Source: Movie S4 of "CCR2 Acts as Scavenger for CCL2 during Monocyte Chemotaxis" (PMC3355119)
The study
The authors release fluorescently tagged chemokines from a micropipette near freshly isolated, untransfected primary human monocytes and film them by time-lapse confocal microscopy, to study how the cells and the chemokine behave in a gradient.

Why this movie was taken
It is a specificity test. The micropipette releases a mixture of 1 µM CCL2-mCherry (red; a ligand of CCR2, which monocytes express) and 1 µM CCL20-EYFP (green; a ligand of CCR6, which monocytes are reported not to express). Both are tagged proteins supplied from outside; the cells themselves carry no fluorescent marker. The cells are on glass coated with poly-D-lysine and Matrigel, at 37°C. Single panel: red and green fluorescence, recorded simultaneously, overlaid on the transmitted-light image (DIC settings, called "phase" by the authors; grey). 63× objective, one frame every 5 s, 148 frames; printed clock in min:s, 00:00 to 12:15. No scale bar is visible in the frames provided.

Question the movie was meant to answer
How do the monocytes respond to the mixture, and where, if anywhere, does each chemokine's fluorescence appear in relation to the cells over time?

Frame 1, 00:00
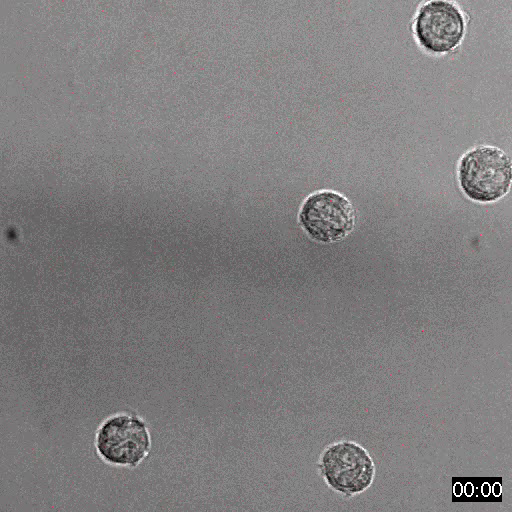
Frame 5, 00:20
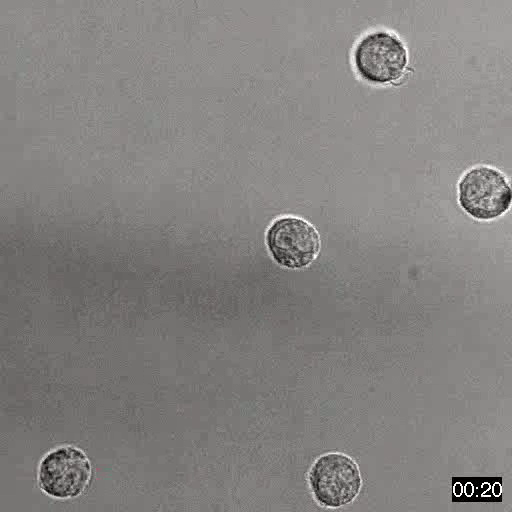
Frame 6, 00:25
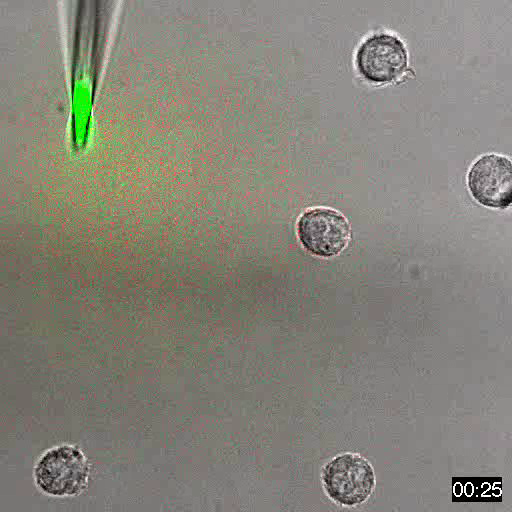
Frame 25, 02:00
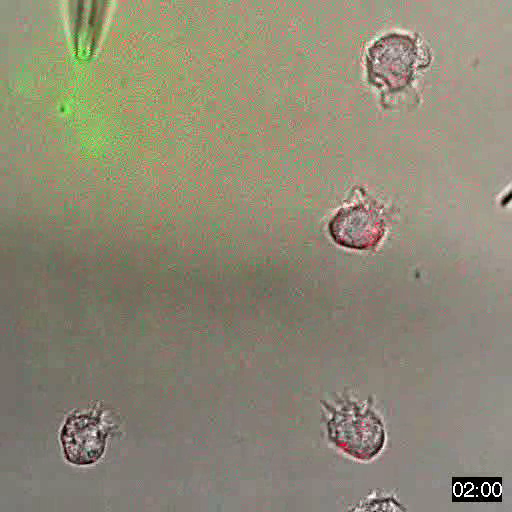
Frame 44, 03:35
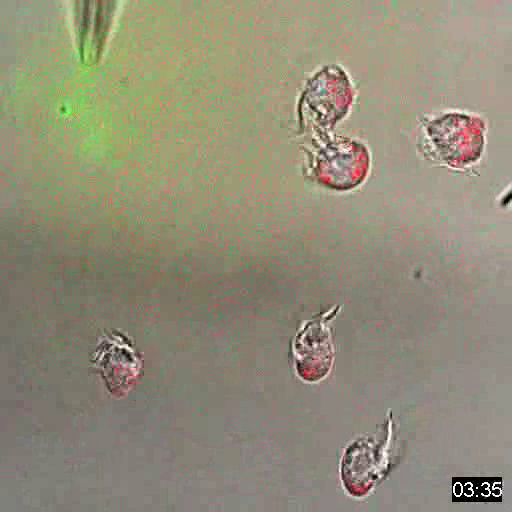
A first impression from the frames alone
CCL2 collects on the down-field flank before a source-facing front is established. Seen: The central cell has a faint CCL2-mCherry rim at 00:25. By 01:00-01:20 the signal lies mainly on the flank away from the tip, where its early ruffles also face. Only after about 01:35 do ruffles shift to the source side, and the loaded flank becomes the rear. Known: Leukocyte chemoattractant receptors are often fairly uniform on the surface, and caps can move rearward with membrane or cortical flow. Inference: The ligand-loaded side may be set, or report a hidden rear, before the visible front aligns. The site of first ruffling may become the sink for ligand. Pipette flow pushing protrusions downstream is a serious alternative.

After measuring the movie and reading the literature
Early chemokine side does not predict cell rear
One monocyte first gathered chemokine on the side away from the source, as the first reader saw, but three other clearly measured cells gathered it on the source side first and carried it at the rear later, so the first loaded side does not reliably mark the future rear.

Does CCL2 mark a monocyte's future rear before the cell has found its front? No membrane marker, surface-receptor label, flow measurement or raw red channel exists here, so cause cannot be tested. What can be tested, in few cells, is direction and order.

The central cell behaves as described. A faint rim at 00:25 gives way to red on the far flank, where its ruffles also point. In frames 7-22 red and protrusions stay 15-36 degrees apart, and the far half exceeds the near half beyond the empty background. Red reaches the rear by frames 23-26, before the measured protrusions face the source. That favours the first reader, in one cell.

The neighbours do not follow. The lower-right cell, offered as a weaker parallel, carries red on its source half until about frame 20 and at its rear from frame 24. The lower-left does the same more weakly. The upper-right has too little red to judge. In Movie S7 one cell shows the sequence clearly: red about 40 degrees from the source for 20 frames, then about 170 degrees.

Altogether 10 of 11 measurable cells start in the source half and 1 starts on the far side. The count is softer than it sounds: the eight cells from other movies had no background null, and a haze gradient could imitate source-side red. The full source-half-then-rear sequence is clear in 3 cells and weak in 2. All three S1 cells failed to reach the rear in the windows measured.

I had also proposed that ruffles collect the early signal. In this movie 9 of 12 early windows agree, but elsewhere only about 14 of 33 do, with one in four expected by chance. That idea is kept for the central cell and a few others, not as a rule, although the group's earlier paper says that ruffling raises relative receptor density at the front.

The claim that remains, at about 65%, is that the first loaded side does not set the rear and that rear loading goes with polarization. Outflow from the pipette may have biased the central cell; the four cells' first ruffles do not all point outward, but flow was not measured.

The source paper already reports perimeter binding, rear endosomes, relocation on reversal, and random placement under pertussis toxin. Fig 3, the only figure of this movie, skips the early window. What is left is a small descriptive detail, and one cell that starts on the far side for reasons unknown.

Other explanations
(1) First reader: the loaded side sets or reports a hidden rear before the front aligns. For: 1 of 11 cells (central), where red is at 175 deg while protrusions are still at -77 deg. Against: 3 cells have clear source-half loading followed by an opposite rear; in the central cell protrusions already point down-field in f7-8 (-132, -121 deg) while red does not (-41, -64 deg; two noisy frames). About 12%.
(2) Pipette outflow moves ruffles and ligand downstream. For: constant 15 hPa; central and upper-right ruffle away (-151, -177 deg). Against: lower-right and lower-left do not (-57, -47 deg); the paper says medium alone did not polarize cells (not shown). Flow was not measured. About 10% as main cause; it could still explain the central cell.
(3) Artefact of overlay, halo or haze. For: weak compressed colour; a source-to-far haze gradient could mimic source-half red in S1, S5, S7, where no background null was run. Against, for this movie: background discs show no down-field bias, and Fig 3's separate red channel shows puncta in cells at 03:25, though not in the early window. About 5% for the central flank.
(4) Polarity present before the ligand. For: upper-right already has a small ruffle before the pipette is seen. Not excluded; about 8%.

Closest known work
Nearest opened: PMC3355119 (source, opened, text read in full): same movie, perimeter binding then rear endosomes, and rear relocation on reversal. Left as new: only the per-cell early direction of red, and one cell that starts on the far side. PMC2855346 (opened, passages only): same group, THP-1 cells; tagged receptor uniform on the membrane, with ruffling giving a relative increase at the front; no fluorescent ligand on endogenous CCR2 in the passages read. PMC8595366 and PMC2671458 (not opened, abstracts only): a refractory rear in HL60-like cells, and flotillin domains that accumulate in the neutrophil uropod; related, neither is about chemokine ligand.

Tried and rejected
General ruffle-capture rule: rejected as a rule (about 14 of 33 windows agree outside this movie). Single-frame protrusion angles too noisy, so windows of four or five frames were used. A check printed nothing; a check repeated the half-cell test but not the planned threshold and opening-radius check, so robustness of protrusion angles is untested. Checks used a fixed tip position (84,60); a check used a tracked tip, replaced by a fixed one where tracking jumped to a green patch. S1 d gave no track, S5 a no red direction. Green was not used as an independent control because it is anticorrelated with the red index by construction. No tool calls were left for new tests at revision.

